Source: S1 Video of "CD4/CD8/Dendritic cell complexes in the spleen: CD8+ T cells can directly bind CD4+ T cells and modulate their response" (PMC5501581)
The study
The authors use two-photon microscopy in the exposed spleen of living, anaesthetised mice to watch T cells and antigen-presenting dendritic cells soon after T cell transfer. Hosts are irradiated Rag2-/- female mice given GFP+ Rag2-/- bone marrow; about 3.5 days later they receive naïve transgenic CD4+ and CD8+ T cells specific for the male antigen.

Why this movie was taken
It is part of the basic description of single T cells in the red pulp. CD8+ T cells express DsRed (red); CD4+ T cells carry CellTrace Violet dye (blue). Marrow-derived cells carry GFP (green), though the caption does not mention them. Small blue spots are cell debris. White lines are tracks of T cells. Single panel, z-stacks collapsed to one plane, one stack per 60 s; the printed clock runs from 0 to 1 h 20 min. Scale bar 40 µm. The caption says 4–6 h after transfer; the text cites this movie for 15 min to 4 h. The marrow here is probably male (antigen-bearing), but the caption does not say.

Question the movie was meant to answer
How do individual CD4+ and CD8+ T cells behave over time in the red pulp, and do they move?

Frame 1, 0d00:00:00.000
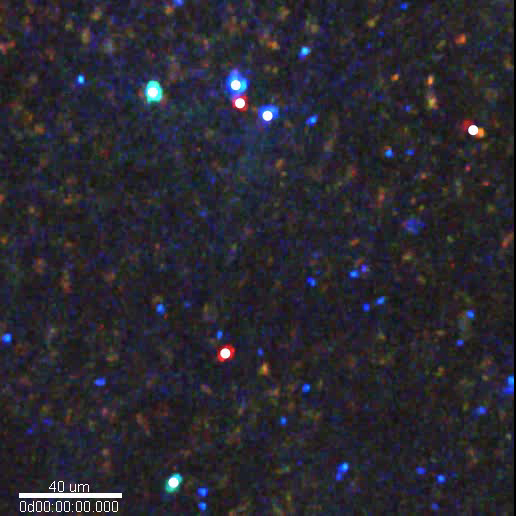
The splenic red pulp is an open blood filter: blood leaves arteriole ends, percolates through macrophage-rich cords and re-enters venous sinuses. Injected T cells arrive this way. In intact spleens some attach to perivascular stroma without needing CCR7, then use CCR7 to migrate one way into the white pulp [PMC7237890]. This Rag2-/- host has no T or B cells of its own and was irradiated, so the transferred cells enter an almost lymphocyte-free tissue being repopulated by GFP+ marrow. If that marrow is male, its dendritic cells could present the antigen both T cell types recognise. Such recognition usually makes a T cell slow or stop. Red pulp T cells in ordinary spleens are also mostly round and nearly stationary [PMC7237890], so movement is informative but arrest alone does not report antigen.

At the start, T cells are sparse and mostly single across about 200 µm of tissue. Two CellTrace Violet-labelled CD4+ cells and three DsRed+ CD8+ cells are marked for tracking. One CD8+ cell abuts a CD4+ cell, with the other CD4+ cell about 12 µm away; projection through depth could exaggerate this closeness. Two more marked cells give both GFP-range and violet signal, so their identity is uncertain: perhaps GFP+ cells carrying violet material, or spectral overlap. Scattered violet debris probably comes from dying CD4+ cells. One frame cannot show whether any cell is moving.

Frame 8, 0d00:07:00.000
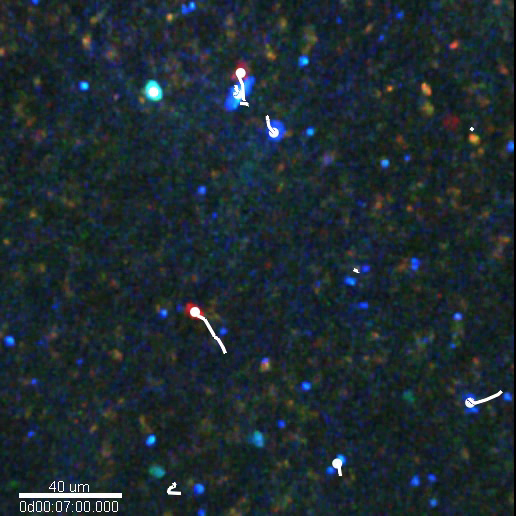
The CD8+ T cells are crawling, so at least some transferred cells in the red pulp are motile and not simply lodged. The solitary DsRed+ cell travels about 20 µm on a fairly straight path, in uneven steps averaging 3 µm/min. This is slower than the roughly 10 µm/min typical of naïve T cells in lymph nodes. Blood flow would probably carry a cell faster, so active migration through the cords fits better.

The other CD8+ cell lingers beside its CD4+ neighbour for about four minutes, then slides 12 µm along it. The CD4+ cell elongates but hardly shifts, so the contact is not a fixed one. The second CD4+ cell stays round, and much of its 7 µm displacement matches nearby debris, suggesting tissue drift. The far CD8+ cell has probably moved away or deeper, since a dim DsRed cell now lies near its abandoned track. The upper GFP/violet cell stays put. Several new tracks sit on debris-sized violet spots, so they are weak evidence for CD4+ motility.

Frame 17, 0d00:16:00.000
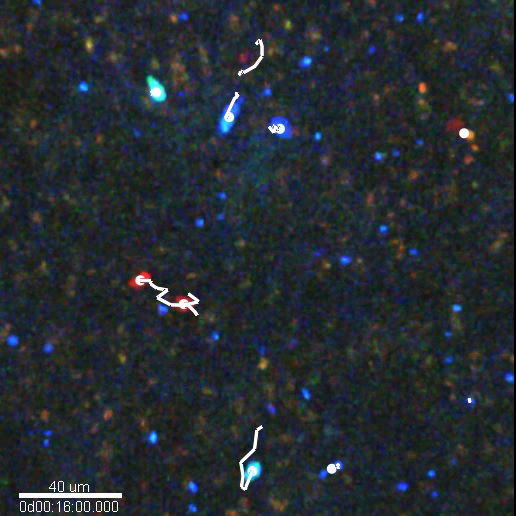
Both T cell types now look motile, moving in short runs broken by pauses and turns. The formerly solitary CD8+ cell covers about 12 µm in two minutes, then doubles back and creeps. A second DsRed+ cell appears beside it around 10–12 min, most likely from another depth because division this soon is implausible; their identities could have swapped as they passed. They stay near each other but separate.

The upper CD8+ cell leaves its CD4+ neighbour, travels about 15 µm, turns and dims, probably moving deeper. The elongated CD4+ cell then shifts about 10 µm the opposite way while nearby debris barely moves, so this looks like true crawling and their contact was brief. The round CD4+ cell moves no more than debris.

A lower GFP/violet cell runs about 25 µm, then reverses. That motility would suit a CD4+ T cell, though a marrow-derived cell carrying dye remains possible. The upper one stays put but tapers, suggesting an active cytoskeleton.

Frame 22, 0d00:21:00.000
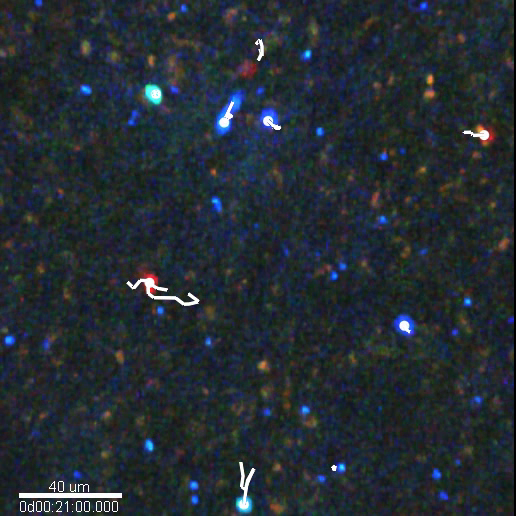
The red pulp T cells keep alternating between crawling and halting, and the two CD8+ cells that met now move along much the same route. The trailing one advances about 16 µm in five minutes to roughly where the leader stood at 16 min, while the leader goes slightly ahead, then fades after 19 min, probably into depth. A shared path through the cords could explain this; attraction between them is only a guess. The far CD8+ cell, dim and nearly parked until 17–18 min, covers roughly 14 µm by 21 min, passing an autofluorescent speck while its DsRed signal brightens. It was therefore pausing, and probably rises from depth.

The upper CD8+ signal strengthens again and moves toward the elongated CD4+ cell without touching it, which fits a return from depth. That CD4+ cell changes shape yet hardly advances, so it is paused but active. The round CD4+ cell shifts about 5 µm, now somewhat more than nearby debris.

A round CD4+ cell appears within one minute at 17 min and then stays put. Delivery by blood followed by lodging is possible, as is movement from another depth. The lower GFP/violet cell rests until 18 min, then runs about 11 µm in two minutes.

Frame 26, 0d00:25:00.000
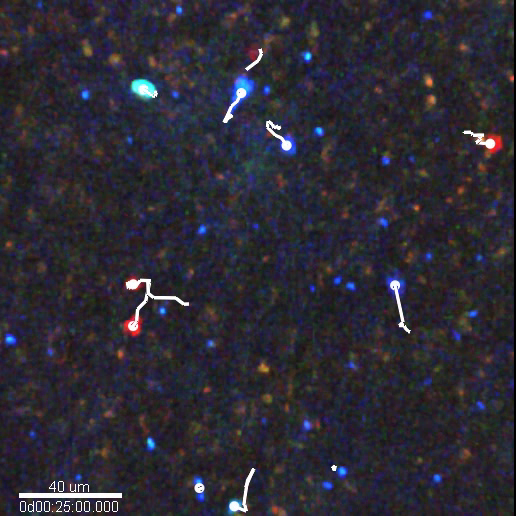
The transferred CD4+ cells now show clear locomotion. The round CD4+ cell, until now hardly distinguishable from drift, crawls about 12 µm in four minutes while nearby debris holds still, so its arrest was reversible. Its elongated neighbour broadens at the front, thins at the rear, then draws in its tail and rounds up farther forward. That sequence suits amoeboid crawling, in which actin extends the front and myosin contracts the rear.

The CD4+ cell that appeared at 17 min sits still until 24 min, then lies 16 µm away a minute later, still round. It may have sprinted, or been dislodged by blood and caught again; a switch between two cells is also possible. One small violet fragment shifts about 11 µm too, perhaps by flow or inside an unlabelled phagocyte.

The two CD8+ cells separate: one crawls about 18 µm away, while a DsRed+ cell brightens near the old route, probably the former leader returning from depth. The shared path thus shows no lasting attachment.

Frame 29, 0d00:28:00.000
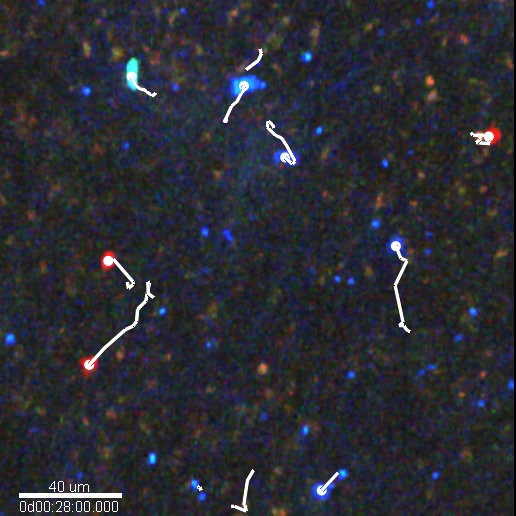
The T cells are in a burst phase, and the two CD8+ cells move farther apart in this interval. The lower one shifts only 3 µm in the first minute while spreading a lobe ahead, then runs about 11 and 9 µm along that line, near lymph-node speed. Protrusion before displacement suits active crawling. The upper one rests, jumps about 12 µm in one minute while elongated, then rounds up and stalls. The far DsRed+ cell hardly moves.

The CD4+ cell that leapt at 25 min continues about 15 µm the same way in uneven steps, which favours crawling over a single dislodgement. The other round CD4+ cell advances, then backs up. The upper GFP/violet cell, which had only crept about 4–5 µm by 25 min, now stretches and moves about 7 µm more while nearby debris stays put, so it is motile too. Its lower counterpart disappears, leaving the field or going deeper.

A CD4+ cell enters from the field edge, moving about 8 µm in two minutes; the track joining it to a neighbouring fragment is probably a linking error.

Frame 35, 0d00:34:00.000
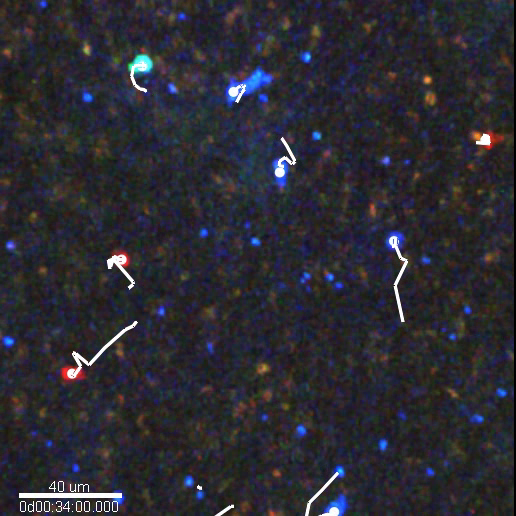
The T cells drop out of their burst into a pausing and turning phase, with protrusion continuing despite little net movement. The lower CD8+ cell slows from about 4 to 1 µm/min over three minutes, then doubles back at roughly 5 µm/min for two minutes and stalls. The upper CD8+ cell creeps only about 5 µm net, and the far one stays confined. The CD4+ cell that had been sprinting rounds up almost in place, so both subsets pause. Brief antigen sampling or intrinsic stop-and-go migration could each explain this; no lasting T cell pairing appears.

The middle CD4+ cell elongates as it creeps 6 µm. The cell above it becomes branched, then stretches to about 18 µm; its marker's shift mostly reflects this shape change. A phagocyte carrying violet dye, or overlapping cells, now rivals my CD4+ reading. The upper GFP/violet cell moves, then rounds up. The lowest CD4+ cell leaves the field; an elongated one soon appears nearby, probably the same cell turning back.

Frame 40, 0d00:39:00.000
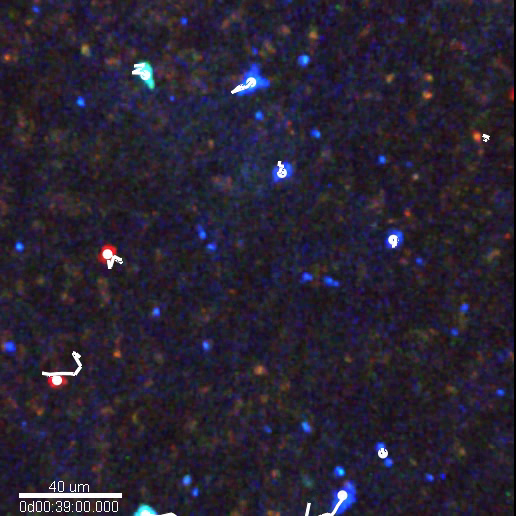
The T cells remain mostly in their pausing phase, but arrest is a state of individual cells rather than of the tissue: some stay still while others crawl. Two CD4+ cells, the middle one and the former sprinter, shift no more than about 1 µm over five minutes, and the middle one rounds up. Lost polarity with lost movement fits a real stop. Antigen contact could cause it, but the movie shows no partner cell.

The lower CD8+ cell crawls about 12 µm in three minutes, then doubles back 7 µm. The upper one stretches, shifts 4–5 µm in a minute and rounds up. The far CD8+ cell leaves its spot for the field edge; the autofluorescent speck left there may have exaggerated its earlier confinement.

The branched violet cell withdraws one process while its body stays put, keeping a phagocyte plausible. The upper GFP/violet cell creeps back and forth, changing shape. A similar one enters at the lower edge, perhaps the one lost earlier, and the lowest CD4+ cell advances 7 µm, then stalls.

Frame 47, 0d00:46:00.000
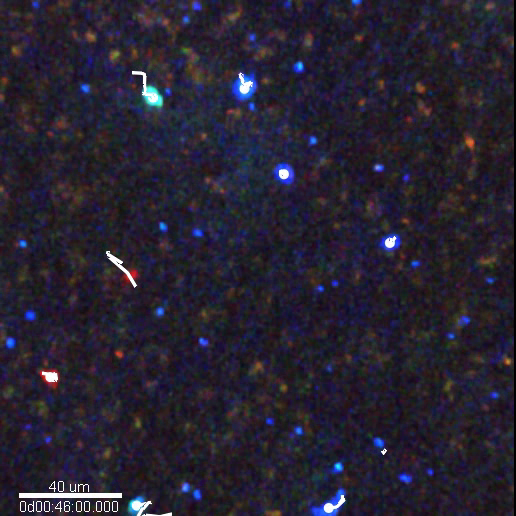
The red pulp T cells still switch between stopping and crawling individually. The upper CD8+ cell pauses until 41 min, covers about 9 µm in the next minute, slows, then dims by 45 min, probably moving deeper. Meanwhile the lower CD8+ cell stays within about 3 µm, and the far one leaves the field after 42 min.

Two CD4+ cells have now held position for about 12 minutes, apart from shared tissue drift. The middle one briefly pushes out a side lobe around 44–45 min, so it is stopped but active. The lowest CD4+ cell waits about five minutes, then stretches and crawls 7 µm. This heterogeneity could reflect local antigen contact or intrinsic stop-and-go; no partner is identifiable.

The branched violet cell repeatedly reorients its processes, then rounds up to about 11 × 9 µm. Even compact, it covers roughly half again or more the area of the two held CD4+ cells and gives more GFP-range signal, so a large or spread CD4+ T cell and a phagocyte carrying violet dye both remain possible. The upper GFP/violet cell makes its main advance, about 6 µm, between 40 and 42 min.

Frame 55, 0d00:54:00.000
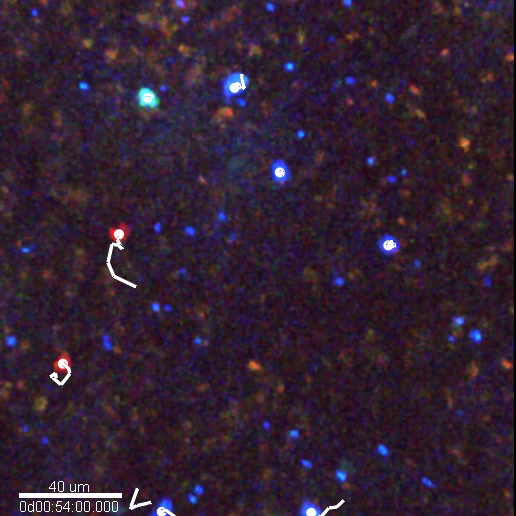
The contrast between subsets sharpens here: both tracked CD8+ T cells resume crawling while the central CD4+ cells stay put. The upper CD8+ cell doubles back at 6–7 µm/min until 49 min and its DsRed signal recovers, which supports a return from depth; it then shifts only about 5 µm net in five minutes. The lower CD8+ cell stays parked until 47 min, moves about 7 µm, dims and spreads, then hooks back and slows. Its long pause was therefore reversible.

The two round CD4+ cells have now held position for about 20 minutes, moving no more than nearby debris; the middle one still changes shape slightly. Such persistence suggests retention, but its cause is open: antigen or stroma could hold them, yet T cells in ordinary red pulp are also mostly round and nearly stationary [PMC7237890]. No partner is visible. The upper violet cell reshapes and the upper GFP/violet cell rounds up, both shifting only with the tissue.

At the lower edge, the GFP/violet cell moves about 7 µm and vanishes after 51 min; the violet-only cell nearby by 53 min is probably a different CD4+ cell.

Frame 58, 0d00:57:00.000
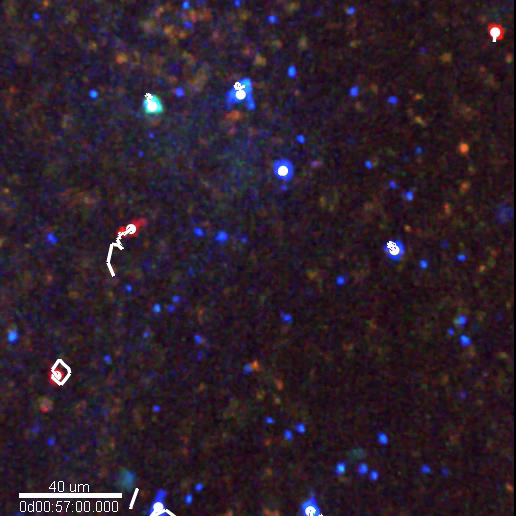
The CD8+ T cells keep crawling while the central CD4+ cells remain held. The upper CD8+ cell pushes a DsRed+ lobe ahead by 55 min, with little displacement, and elongates along that line as it moves about 4 µm in the last minute. Protrusion before advance again suggests actin-driven crawling. The lower one speeds up to about 5 µm/min, slows, and closes a loop only 8–10 µm across, so it is motile but confined, as though searching locally. Another CD8+ cell enters at the far edge, moving about 8 then 3–4 µm; it could be new or the one that left earlier.

The two round CD4+ cells shift only about as much as nearby debris. The large upper violet cell forks as one process meets an adjacent fragment; overlap may create that arm, but uptake is possible, which adds some weight to the phagocyte reading. Both lower-edge CD4+ cells extend processes inward. A dim GFP/violet cell reappears near the lost one's track, probably rising from depth.

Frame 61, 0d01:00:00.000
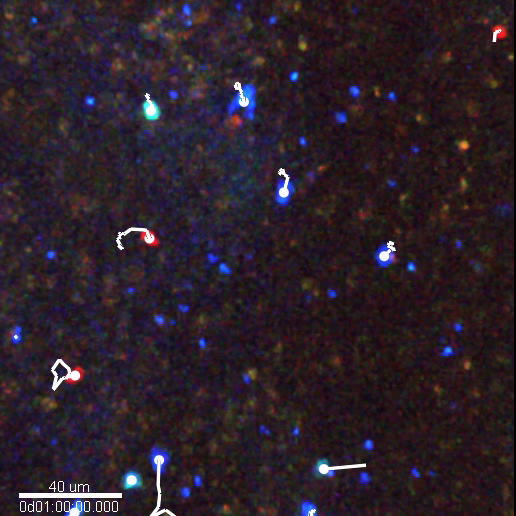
The held and moving states now start to mix, with the clearest crawling at the lower edge. The CD4+ cell that had extended a process inward follows it, covering about 18 µm in steps of roughly 5, 4 and 10 µm, far more than neighbouring debris. Protrusion before advance again suggests actin-driven crawling, now at lymph-node speed in a CD4+ cell.

The middle CD4+ cell, parked for over 20 minutes, forms a small bulge by 59 min, then elongates and shifts about 6 µm that way. Debris farther along moves almost as much in this minute, so release is likely but unproven. The former sprinter matches adjacent debris and remains held.

The lower CD8+ cell steps out of its loop, doubles back and exits on the opposite side, so its confinement was temporary. The upper one advances about 6 µm, then rounds up; its final turn is largely drift.

The dim GFP/violet cell brightens in place, supporting a rise from depth. Another brightens while moving, although its track apparently starts on a fragment.

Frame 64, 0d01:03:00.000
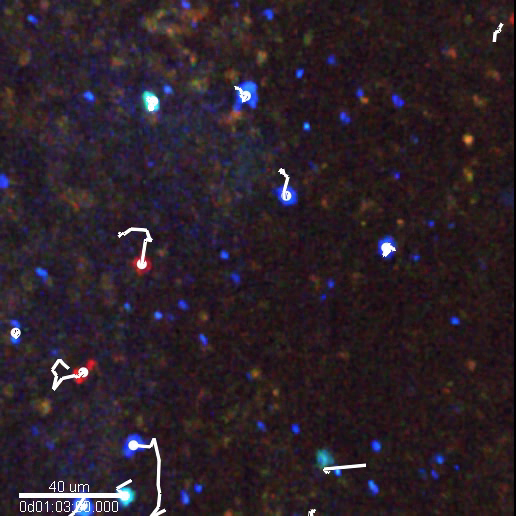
The red pulp T cells keep moving in separate bouts, and turning now dominates. The crawling CD4+ cell from the lower edge advances about 8 µm, slips back 3 µm, then turns nearly at right angles and covers about 7 µm with its body elongated. The upper CD8+ cell stays put for two minutes, spreading DsRed+ cytoplasm to one side by 62 min, then moves about 10 µm that way in the last minute. The lower CD8+ cell advances only 3–4 µm but stretches into two lobes, perhaps squeezing through a narrow gap or beginning a new run.

Nearby debris has now rebounded 3–6 µm, whereas the middle CD4+ cell keeps its new position and rounds up. That strengthens the case that it truly moved, then stopped again. The former sprinter rebounds with the debris, so it remains held.

The left GFP/violet cell near the lower edge turns as it crawls; the other dims, probably into depth. The far CD8+ cell reaches the field edge and exits.

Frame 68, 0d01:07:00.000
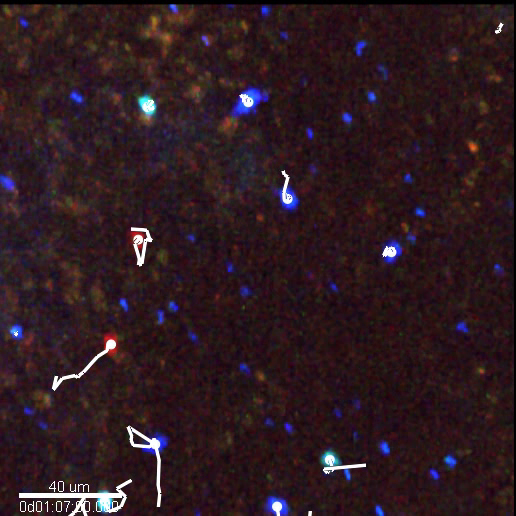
The T cells show that a run's direction is easily reversed. The lower CD8+ cell draws its two lobes together and advances along the line of the leading one, covering about 8, 4 and 3 µm in successive minutes before nearly stopping. This supports my earlier reading that the stretched shape was the start of a run.

The upper CD8+ cell rests for about two minutes, then doubles back 6–7 µm in one minute. The crawling CD4+ cell creeps forward and stretches along its path by 66 min, yet lies about 12 µm back by 67 min. Its extension therefore did not commit it to that direction. Both reversals lead back over tissue just crossed, which suits local searching or cord geometry better than a stable attractant gradient.

The middle CD4+ cell and former sprinter shift no more than tissue drift, so both remain held. The lower-edge GFP/violet cell turns while crawling; the dim one brightens almost in place, probably rising from depth. Another CD4+ cell enters there by 67 min.

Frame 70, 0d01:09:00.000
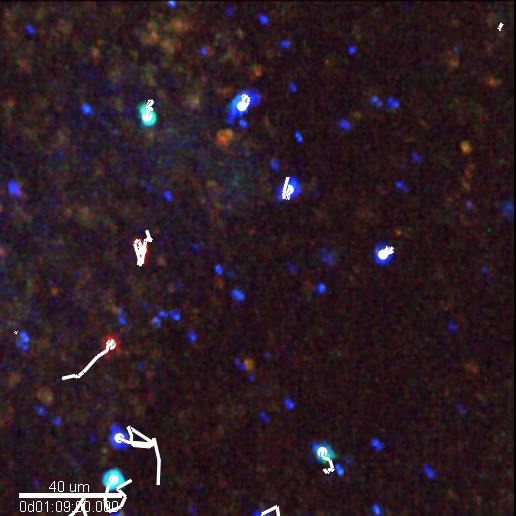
The T cells again shuttle over short ground, most clearly the CD4+ cell near the lower edge. After slipping back, it now retraces its last path in the other direction, about 11 µm in the first minute with a broad front, then about 3 µm more as it turns. Repeated passes over the same stretch further support local searching or confinement by the cords. The lower-left GFP/violet cell stretches, advances about 9 µm and rounds up, ending about 16 µm from it; nothing shows that they interact.

The lower CD8+ cell has stalled, with no net displacement, and the upper one doubles back only about 4 µm.

The middle CD4+ cell creeps back 3–4 µm, opposite to nearby debris, so my last reading of it as firmly held was too strong: it is only loosely retained. The former sprinter still shifts with the debris. The upper violet cell forks again, then compacts beside a fragment, so uptake remains unproven. The newly entered CD4+ cell turns and crawls to the field edge.

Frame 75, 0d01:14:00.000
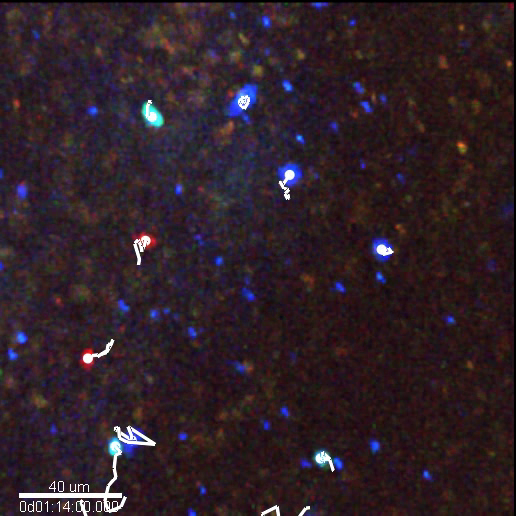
Two cells that had only been near each other at the lower left now touch. The GFP/violet cell crawls about 12 µm toward the CD4+ cell, mostly at 4–5 µm/min, while that cell advances about 4 µm and then rests. They abut by 72 min. In the next minute the CD4+ cell slides past to the other side, both stretched, then draws partway back alongside. Its GFP signal tells the partner apart, so this is not a swap of identities. If the partner is a marrow-derived cell, antigen sampling is possible; chance crowding in a narrow cord or overlap in depth could also explain it. The contact is still present, but only about two minutes old.

The lower CD8+ cell leaves its stall and creeps about 10 µm at a steady 1–4 µm/min, running back beside its earlier path. The upper one stays nearly put until 72 min, then shifts a few micrometres.

The middle CD4+ cell advances about 6 µm, more than the closest debris, confirming loose retention. The former sprinter remains held.

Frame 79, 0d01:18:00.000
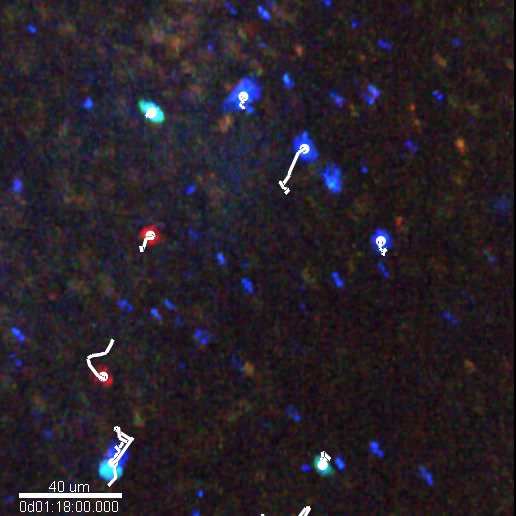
The middle CD4+ cell, loosely held for much of the hour, breaks into a directed run. It stays put until 75 min, then covers about 11 µm in three minutes at 3–4.5 µm/min while debris shifts only 2–3 µm. Its retention was thus reversible, which argues against lasting antigen-driven arrest. It ends beside a violet fragment; nothing shows uptake. A ragged CD4+ cell, barely visible at 77 min, appears about 16 µm away by 78 min, probably rising from depth, though delivery by blood is possible.

The touching lower-left pair stays together for about six minutes in all and now moves in tandem. The GFP/violet cell retreats about 9 µm along its earlier path, and the CD4+ cell stretches and follows against the drift. That suits adhesion, or two cells sharing one cord space; their tracks probably swap here.

The lower CD8+ cell turns sharply, crawls about 8 µm by 76 min, then stalls. The upper one is parked, and the former sprinter moves only with the tissue.

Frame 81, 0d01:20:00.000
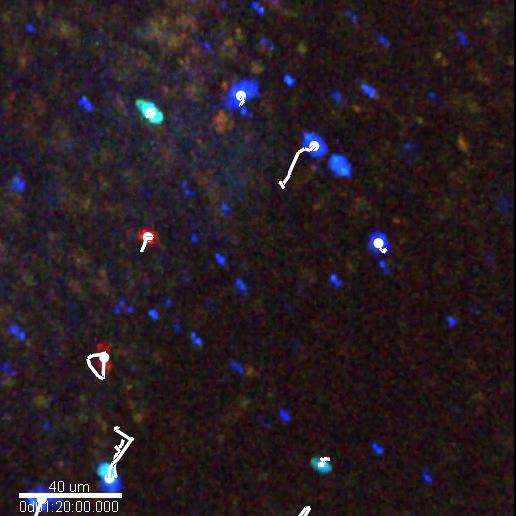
The T cells finish as they began, each switching on its own between crawling and stopping. The lower CD8+ cell rests for a minute, then doubles back about 7 µm, its dim DsRed body stretched, closing another tight loop that supports local searching. The middle CD4+ cell turns sharply and slows to about 4 µm in two minutes. The ragged CD4+ cell moves about 7 µm in the first minute, then rounds up beside it without clear contact, so it is motile and not merely lodged by blood.

The lower-left CD4+ cell slides about 10 µm past its GFP/violet partner to the far side. Their association has lasted eight minutes but keeps rearranging, unlike a stable synapse; adhesion or a shared cord remains possible. Another CD4+ cell appears at the field edge nearby.

The upper CD8+ cell stays parked. The former sprinter, held for about 45 minutes, is the best case for lasting arrest, with its cause unseen. Overall, both subsets move, mostly locally and intermittently.

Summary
Splenic red pulp filters blood through open cords, and the transferred T cells here are sparse, mostly single cells within it. Many crawl by themselves rather than lodging. DsRed+ CD8+ T cells already move by 7 min. CellTrace Violet-labelled CD4+ cells move clearly by 25 min. Both types alternate short runs, typically 3–10 µm/min, with pauses, turns and doubling back. Protrusions often precede displacement, which suits actin-driven crawling more than transport by blood.

A burst around 25–28 min gives way to more pausing by 34 min. One formerly fast CD4+ cell then moves only with the tissue until 80 min. The middle CD4+ cell also parks, but shifts around 60 min and runs about 11 µm from 75 to 78 min. Both CD8+ cells keep moving intermittently. From 54 to 80 min their net displacements are only about 11 and 16 µm. Late in the movie, a CD4+ cell and a GFP/violet cell touch by 72 min and remain associated, rearranging, until the end.

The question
The movie clearly shows that both CD4+ and CD8+ T cells can move as single cells in this red pulp. CD8+ crawling is evident at 7, 18–21, 28, 49 and 64–67 min; CD4+ crawling at 25–28, 60 and 75–78 min. Movement is mostly local and intermittent. Cells differ: one CD4+ cell stays held for about 45 minutes, while others pause briefly.

It answers only partly how the subsets compare. The two longest-tracked CD8+ cells have median steps of 2–2.5 µm/min, against about 1–1.5 for the two central CD4+ cells, drift included. Few cells remain in view, and some identities are uncertain after depth changes or crossings. It does not show why cells stop, because no antigen-presenting partner is identifiable. In the paper's antigen-free movie both subsets crawl with rough median steps near 2.5 µm/min, but at 24 h after transfer and in a crowded field, so it is not a matched control.

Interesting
First, a CD4+ cell runs at 24–28 min, then stays held from about 34 to 80 min. Antigen recognition, a retention niche or declining health could explain this. So could ordinary red pulp residence, since T cells there are mostly round and nearly stationary in ordinary spleens [PMC7237890]; T cells also pause spontaneously without antigen [PMC5747518]. The arrest is fairly certain; its cause is not. Calcium reporters, MHC class II blockade and female marrow would help separate these.

Second, several cells carry GFP-range and violet signal of about equal strength. Round CD4+ cells show only about a quarter as much GFP-range as violet signal, and the GFP+ cells in the paper's antigen-presenting-cell movie show almost no violet, so simple overlap is an unlikely sole cause. Some crawl, and the upper one changes shape while ending only about 8 µm from its start. They could be marrow-derived cells that took up CD4+ debris, or broadly autofluorescent cells; unusually bright dye-labelled T cells are not excluded. The large branched violet cell, intermediate in this ratio, is also unsettled. I am confident of the dual signal, not its origin. Single-colour controls and sorting with CD3 and CD11c staining would test this.

Third, the 72–80 min association moves partly in tandem while the CD4+ cell slides around its partner. This could be a mobile antigen-sampling contact or shared cord space. Contact is likely, function speculative. Faster, unprojected volumes with labelled stroma and a T cell activation reporter could distinguish these.

